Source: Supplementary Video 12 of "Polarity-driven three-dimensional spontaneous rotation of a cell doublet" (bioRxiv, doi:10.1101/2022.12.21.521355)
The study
The authors embed MDCK II cells (dog kidney epithelium) in Matrigel, a 3D extracellular matrix, close to the coverslip. They film two-cell groups (doublets) and ask how the distribution of myosin relates to cell shape and motion, using live imaging, perturbations and simulations.

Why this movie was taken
It is one of the perturbation tests. The cells stably express iLID-LARG, a light-controlled tool for activating Rho locally at the membrane. Grey shows myosin regulatory light chain (MRLC-iRFP703). Activation starts at time 0; a red square marks the lit region. The methods give 458 nm light every 10 s for 20 min on a confocal microscope. The small coloured marks and line track the doublet's centre of mass, with colour changing over time. The printed clock (read as hh:mm:ss) runs from -22 to 41 min over 32 frames, on average about 2 min apart. Scale bar 5 µm.

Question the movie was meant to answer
Does switching on Rho in one small region change the myosin signal, and does it affect the doublet's shape, position or movement?

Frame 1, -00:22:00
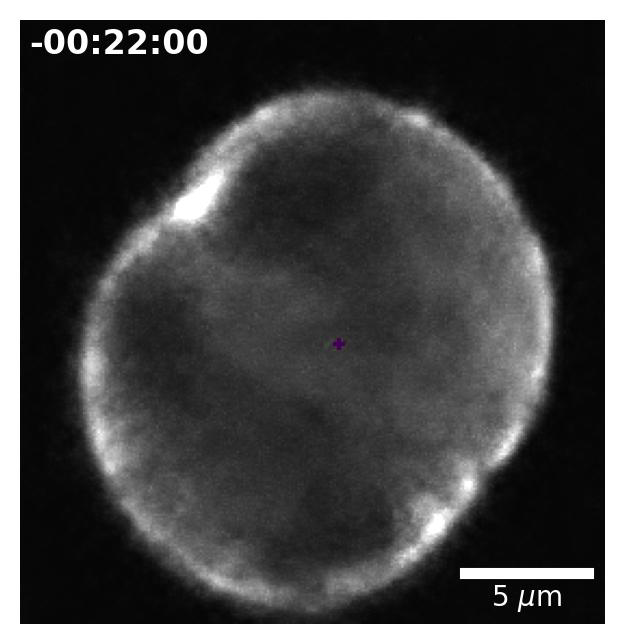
The two MDCK cells press together across a shared, cadherin-based contact, while their outer surfaces face Matrigel. Beneath each membrane, non-muscle myosin II pulls on actin and puts the cortex under tension; MRLC reports where those motors gather. RhoA normally sets this contractility: through ROCK it raises light-chain phosphorylation and through formins it promotes actin assembly. Light will recruit LARG, a Rho activator, to one patch of membrane, testing whether locally imposed Rho activity is enough to build up myosin there and whether the resulting force imbalance reshapes or displaces the pair.

Now, 22 minutes before activation, the cortex is already unevenly loaded. MRLC lines the outer surface of both cells but is strongly concentrated in a compact cluster, roughly 2 µm long, beside one of the indentations where the contact meets the matrix. A weaker, broader enrichment lies near the opposite indentation. The two seem to sit in different cells, an arrangement that could generate a turning force, though one frame cannot show motion. The contact itself has little MRLC, as expected where adhesion lowers cortical tension. These patches are endogenous, so any light response must be judged against them and their own drift.

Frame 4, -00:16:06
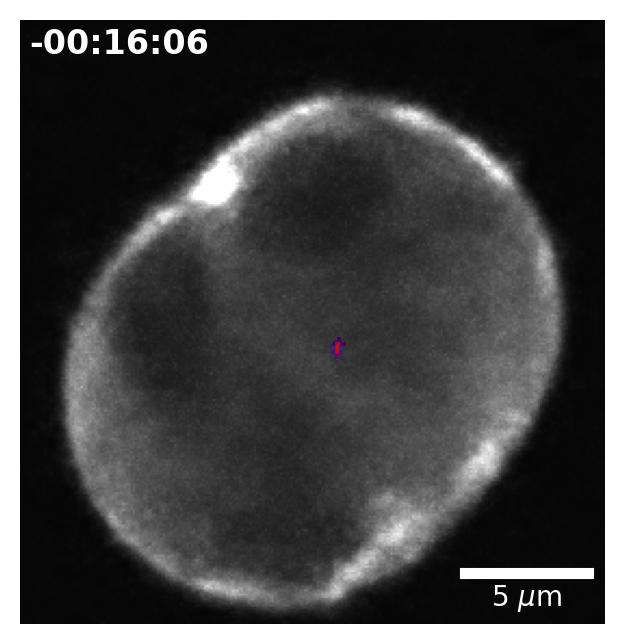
Still without activating light, the doublet turns slowly in place. Its long axis swings about 13° clockwise in 6 min (roughly 2° per minute) and the darker cytoplasmic regions inside turn about 10° with it, so whole cells are moving and not only their cortex. The compact MRLC cluster beside one indentation persists, becoming rounder as its brightest point shifts about 1 µm along the outline, while the strongest myosin patch on the opposite side moves in the same rotational sense. The centre of mass moves only 0.1-0.2 µm, so this is rotation with almost no translation. Myosin probably powers it, since in the same study blebbistatin stops doublets turning, but nothing here tests that.

The junction on that opposite side is remodelling: its indentation flattens, a new sharp corner forms farther round, and the myosin band nearest that corner now lies inside the outline. One cell is probably extending a thin protrusion over its neighbour's flank, although out-of-plane tilt could contribute. If so, the broad enrichment includes overlapping cortices as well as recruited motors. The baseline for the Rho test is therefore a pair already moving and reshaping.

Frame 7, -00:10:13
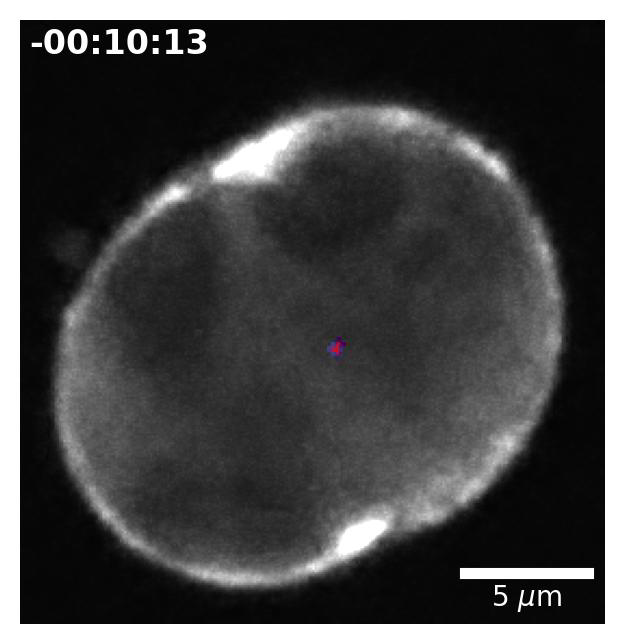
The pair now builds two matched contractile sites on its own, before any light. Beside the junction where one cell probably overlapped its neighbour, diffuse MRLC condensed within about 1.6 min into an intense band, which stayed about 3 µm long. The sharp corner vanished and an indentation reopened next to the cluster. Local actomyosin contraction probably pulled the cortex inward as the thin overlap withdrew, although tilt could also explain this.

The first cluster elongates to about 3.5-4 µm, so each cell appears to hold one cluster, at opposite ends of the contact. The pair's long axis and the cell interiors both turn about 13° clockwise in 6 min, the same 2° per minute as before, so the whole doublet keeps rotating. The centre of mass shifts only about 0.2 µm, as expected if opposing forces cancel but leave a torque. Each cluster lies at its cell's trailing end; whether it drives the turning is not yet tested.

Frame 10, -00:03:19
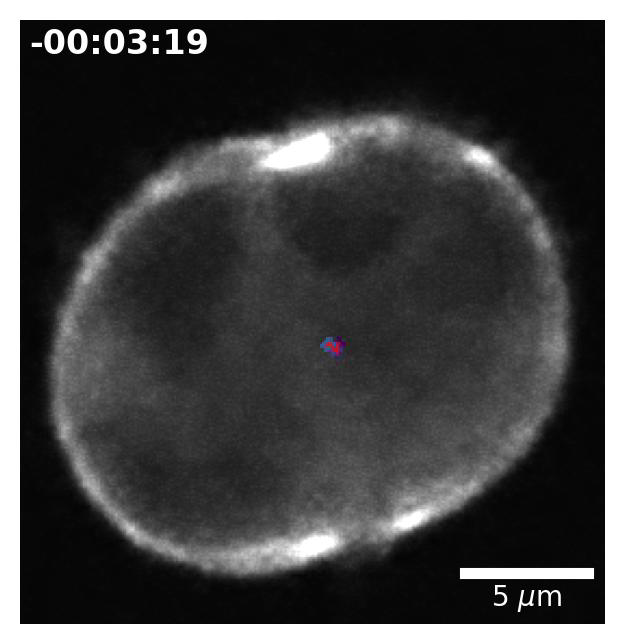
The pair keeps turning clockwise under its own myosin, still before activation. Both contact-end clusters sweep about 12° around a centre of mass that shifts only 0.1-0.2 µm, and the pair's long axis turns the same way. At nearly 2° per minute this is similar to the earlier pace, and it further favours whole-doublet rotation. One small cortical patch far from the contact stays roughly in place, however, so the cortex is not turning as a rigid shell; it may flow, turn over or be held by the matrix.

The two myosin sites are no longer so well matched. One stays intense, and a diffuse band now covers its outer side as the indentation flattens, probably the neighbour's leading end extending over it. The other shrinks and weakens, while a smaller focus appears across the indentation, apparently in the other cell. Rotation continues despite this, so it does not require equal clusters. The Rho test will begin on a steadily turning pair whose myosin redistributes within minutes.

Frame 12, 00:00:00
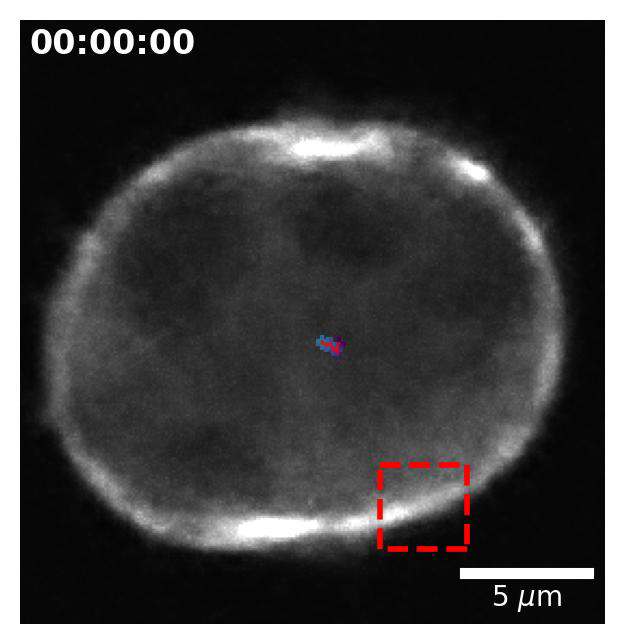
The pair enters the Rho test still turning clockwise. Its contact-end clusters sweep about 9-10° in 3.3 min, and its long axis about 11°. That looks faster than before, but about half falls in the last printed minute, where filming switched to the lit series, so the clock may hide some time. The centre of mass drifts about 0.3 µm, bringing the pre-light total to roughly 0.7 µm. The cluster that had weakened rebuilt itself within about 2 min, lengthening to 3 µm or more, so its decline was a fluctuation in myosin assembly rather than loss of the site. At the opposite end, the bright cluster thins and now lies beneath an outer MRLC band as the indentation flattens, consistent with the neighbour extending over it.

The lit square, about 3 µm wide, covers cortex across the contact from the recovered cluster, apparently in the other cell. The small MRLC focus that arose there about 6 min ago already sits inside the target's contact-side edge, about 1.5 times as bright as typical cortex. This is the baseline, not a response. The choice of site is informative: it is this cell's leading end, while its own cluster trails. If trailing clusters drive the turning, a strong new cluster here should oppose it.

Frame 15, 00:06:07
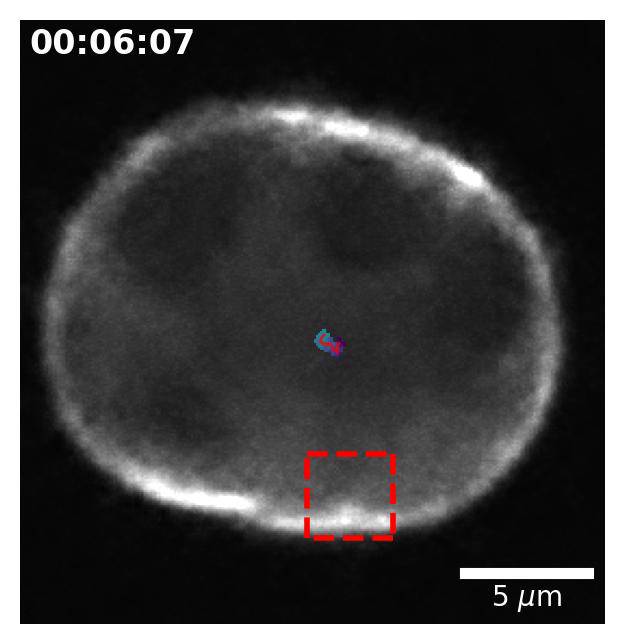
The pair keeps turning clockwise for the first six minutes of Rho activation, its long axis by about 21°, so the light has not visibly opposed its motion. The pre-existing MRLC focus in the lit cell broadens inside the target. Its peak stays about 1.5-1.6 times typical cortex, but by 06:07 it forms a roughly 3 µm patch with a small inward bulge, and its total excess MRLC is up by about a third. Rho acting through ROCK could have spread assembly along the cortex. However, the signal did not rise in the first 4 min, and the target was moved about 20° along the outline with the turning contact, which centred it on this focus. Averaged over the target, MRLC rises only from about 1.3 to 1.4 times typical cortex, no more than unlit cortex varies in 6 min. The response is suggestive at most.

Across the contact, the endogenous cluster dispersed by about 4 min, then reassembled as a brighter band, 4-5 µm long and roughly 25° farther round. That jump probably combines rotation with new assembly, because myosin at the opposite end advances much less and spreads into a long, broken band there. The lit cell does not yet outcompete its neighbour's cluster. The centre of mass shifts about 0.4-0.5 µm, away from the lit side, too little to attribute to Rho.

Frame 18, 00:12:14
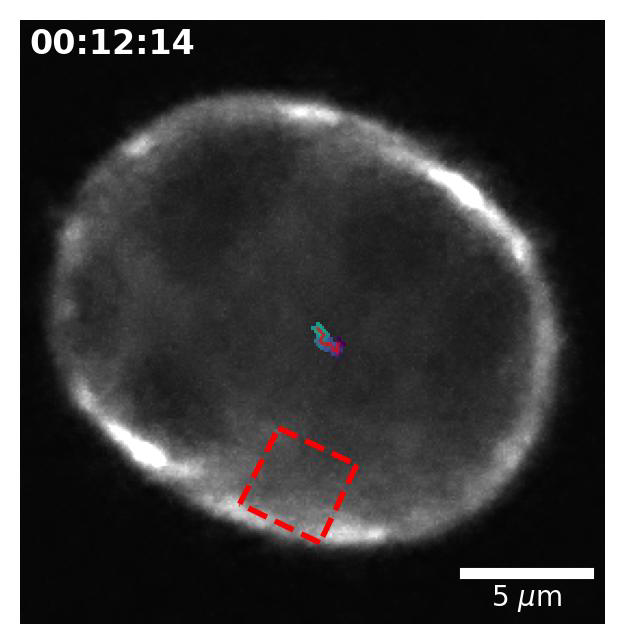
The pair keeps turning clockwise through continued Rho activation. Its long axis turns about 17° in 6 min, near 3° per minute and no faster than in the first six minutes of light, although the neighbour's trailing cluster sweeps about 20°. Neither a brake nor a boost from Rho is visible.

The lit cortex does not hold its myosin gain. The extra MRLC had already gone by about 8 min, when the patch had thinned to its earlier strength; a bright stretch about 3 µm long remained until about 10 min. The target moved on with the turning pair while that focus stayed nearly still, so by 12:14 the focus lies just outside it, on the side away from the contact, and most of the cortex inside is diffuse and moderate. Because the focus arose before light, the simplest reading is an endogenous, slowly moving site left behind, though Rho may have sustained it for a while. The broken band at the opposite contact end has separated into a strong band and a weaker, nearly stationary focus that never received light, which weakens the case for a Rho-specific response.

Both trailing clusters remain brighter than the lit patch, so any counter-torque is probably small. The tracked centre drifts another 0.2-0.3 µm away from the lit side, but the outline's own centroid does not, so this step is near the limit of detection.

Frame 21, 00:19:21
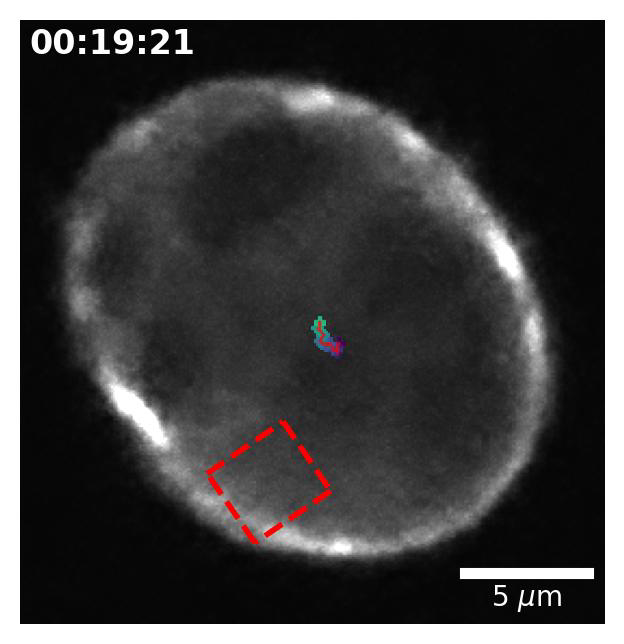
The pair keeps turning clockwise at about its earlier pace near the end of the 20 min of Rho activation. Its long axis turns about 20° in 7 min, and the dark region that is probably the neighbouring cell's nucleus about 15°, or 2-3° per minute. The neighbour's trailing cluster advances only about 10° and holds nearly still until 15 min, so for a time this myosin site lags behind the turning cells and does not report a slowing of the pair.

The lit cortex still builds no lasting cluster. A small MRLC focus appears at its contact-side edge at about 15 min, moves on with the contact, then spreads and fades, while the mean over the target stays about 1.2 times typical cortex. The older focus, at the target's far edge and beyond, dims by 15 min and briefly rebrightens at 19:21. At most, Rho drives brief myosin assembly here, or tension that MRLC does not reveal. The neighbour's cluster stays compact and much brighter, so competition for a limited myosin pool could also cap the lit site, though this is a guess.

At the unlit contact end, the strong band breaks into shorter, dimmer foci, mostly after 17 min, without stopping the turning. The centre of mass moves another 0.2-0.3 µm, then stalls from 15 min under continued activation, which argues against a steady Rho-driven push.

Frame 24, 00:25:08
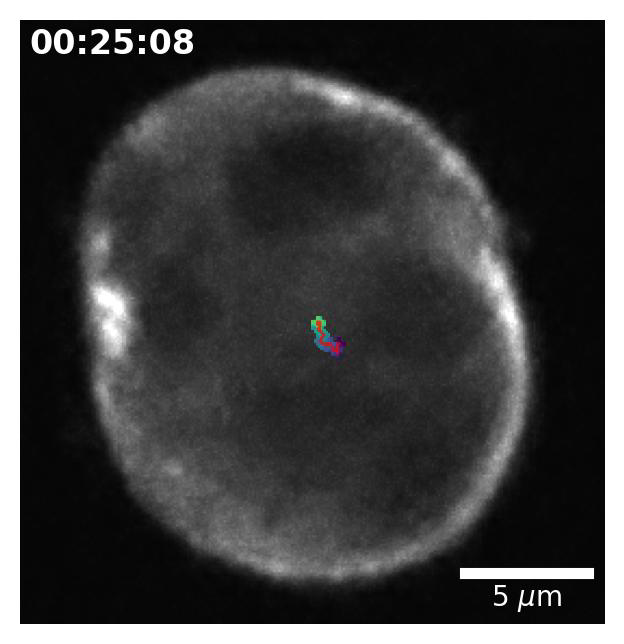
The pair goes on turning clockwise once the light stops, at a pace that shows no clear change. Its long axis turns about 25° and the dark region that is probably the upper cell's nucleus about 20°. About 7-8° of this falls within the 39 s printed between 19:21 and 20:00, a rate several times any within the lit or dark series, so the clock probably skips time where filming restarted. From 20:00 to 25:08 the axis and nucleus turn at about 2.5-3.5° per minute, much as under light, so there is no sign of a Rho-imposed brake being released. The centre of mass moves little. The neighbour's trailing cluster sweeps about 30°, mostly before 22:34, then slows and thickens inward into two lobes beside a shallow indentation.

In the formerly lit cell, the small bright focus beyond the target is gone by 20:00, and its leading end rounds outward under diffuse, weak MRLC. iLID recruitment reverses fast in the dark, with a half-time near 20 s in HeLa cells (PMC10393062), so loss of Rho drive could contribute. But the target cortex was already dim and time may be missing here, so the fading does not demonstrate Rho shut-off.

At the unlit contact end, the indentation reopens with a continuous MRLC band beside it, advancing only about 10°. The endogenous two-cluster arrangement thus re-forms, with myosin reassembling near both contact ends.

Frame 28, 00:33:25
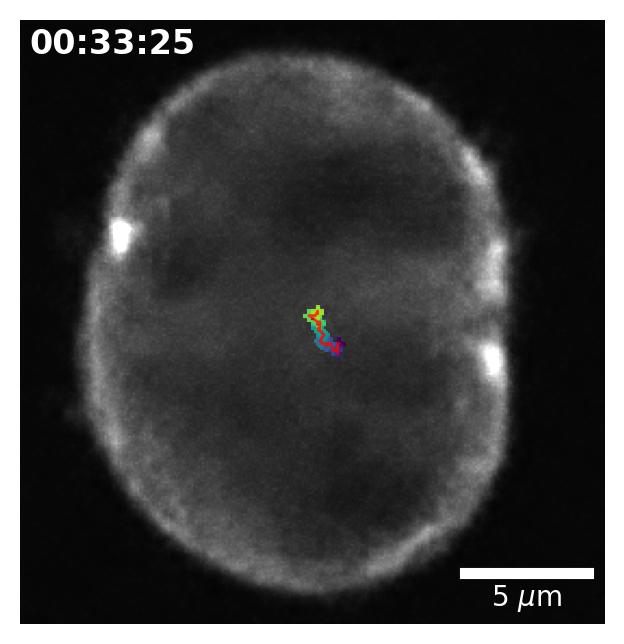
The pair re-forms its two compact trailing clusters, one per cell at opposite ends of the contact, and keeps turning clockwise 13 min after the light stopped. The long axis, the upper cell's cluster and the dark region that is probably its nucleus sweep about 18-23° in 8.3 min. At 2-3° per minute this is within the range seen before and during light, so ending Rho activation left no lasting change in turning.

Both clusters first stretch or blur, then condense after 29:16 into bright foci a little over 1 µm across. Near-simultaneous compaction at opposite ends suggests actomyosin contracting locally, perhaps coordinated mechanically, though chance is possible. The indentation beside the lower cell's cluster sharpens, with a second, weaker MRLC band across it at the upper cell's leading end.

Two outer patches on the upper cell stay nearly still as the nucleus turns past, supporting cortex that flows, renews or is held by matrix. The formerly lit leading end carries only diffuse MRLC, so Rho left no lasting cluster. The centre of mass shifts under 0.5 µm.

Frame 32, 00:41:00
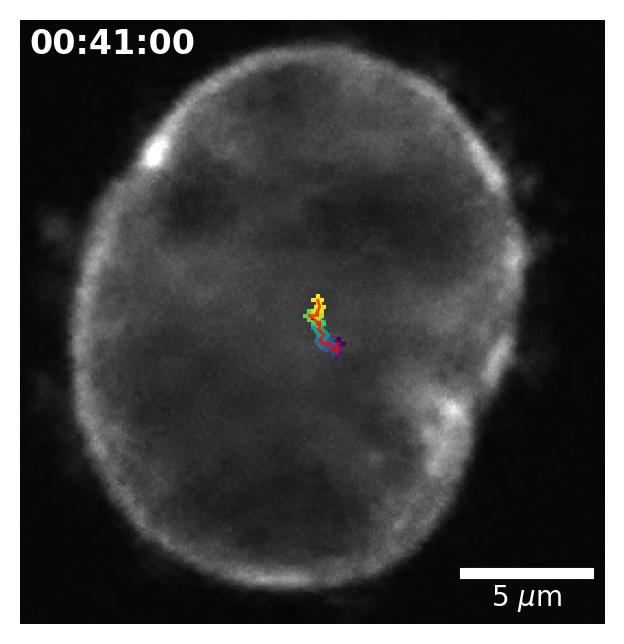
The pair turns on as a whole with no light: its contact ends advance another 20-24° clockwise in 7.6 min, the dark region that is probably the upper cell's nucleus sweeps about 22°, and the long axis about 18°. At 2-3° per minute, contents and contact ends keep pace, so this is rotation of the cells and not only remodelling of the cortex.

The upper cell's trailing cluster fades as a patch ahead of it, almost stationary until then, brightens. They form one band by 37:33, which condenses near the patch's position. The site therefore advances at least partly by myosin assembling at a new place, even while the cell beneath it turns.

At the other end, the lower cell's cluster spreads, condenses, then opens into a broad V after 37:33. The notch deepens and the upper cell's leading end bulges past it with its own MRLC band, probably protruding as the lower cell's cortex is pulled inward.

The centre of mass drifts about 0.3-0.5 µm toward the upper cell, so drift does not require Rho activation. In this doublet, light gave at most a weak, transient myosin gain, without a clear effect on shape or motion.

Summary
The two MDCK cells turned as a pair, clockwise by roughly half a turn in 63 min, while their centre of mass moved only about 1.5-2 µm. Each cell repeatedly gathered MRLC into a cluster near the end of the contact that trails in the rotation. Two such sites, pulling at opposite ends, could largely cancel as net force but leave a torque; the movie shows the association, not the cause, although in the same study blebbistatin stops doublets turning. Before light (-22 to 0 min), the pair built matched clusters by about -10 min and turned at about 2° per minute. Clusters dispersed and re-formed within minutes, and contact-end indentations opened and flattened, probably as one cell's leading end extended over its neighbour. During Rho activation (0-20 min), an MRLC focus already present at the lit site broadened briefly, while turning continued at about 3° per minute. After light, turning went on at 2-3° per minute and compact clusters re-formed near 33 min; by 41 min one had spread beside a deep notch.

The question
Only weakly. The MRLC focus in the lit cell arose about 6 min before light, inside what became the target's edge. At 06:07 it had broadened, with about a third more total MRLC, as LARG-driven Rho could produce. But the gain had gone by about 08:09, was no larger than fluctuations at unlit sites, and the focus stayed dimmer than the endogenous clusters as the target moved past it. No lasting Rho-dependent cluster is visible. No shape change could be assigned to light: similar indentations formed at unlit sites, before and after (-10:13, 41:00). Rotation neither stopped nor reversed. An apparent jump at light-off (19:21-20:00) is probably time missing from the clock. The centre of mass moved about 0.7 µm before light, 0.6-0.7 µm during it and a similar distance afterwards, so its speed did not change. Its heading did swing to point away from the lit side soon after activation began, which would fit a Rho effect. But it stalled from 15 min under light and later resumed much the same heading without light. The movie therefore does not by itself show a shift from rotation to translation, and one doublet without an unactivated control cannot settle causality.

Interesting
1. The trailing myosin site may advance by assembling anew. Outer patches stayed nearly still as the pair turned (25:08-33:25), and after 33:25 one cluster faded as a stationary patch ahead brightened, while the nucleus kept turning. Matrix-held cortex could seed the next cluster; the slow focus left behind by the target (06:07-12:14) behaves alike. Moderately sure; test with photoconvertible MRLC and labelled integrin adhesions.

2. Leading ends seem to protrude over the neighbour's trailing flank, most clearly beside the notch at 41:00. Protrusion and contraction in opposite cells may act as one steering unit at each contact end. Moderately sure, since tilt could mimic overlap; test with mosaic membrane labels, 3D imaging and Rac or Arp2/3 inhibition.

3. Both clusters condensed together between 29:16 and 33:25. Tension passing through the contact might coordinate them, or this is chance. Low confidence from one event; test by cross-correlating MRLC at both ends in many doublets, then cutting the junction by laser or weakening E-cadherin.

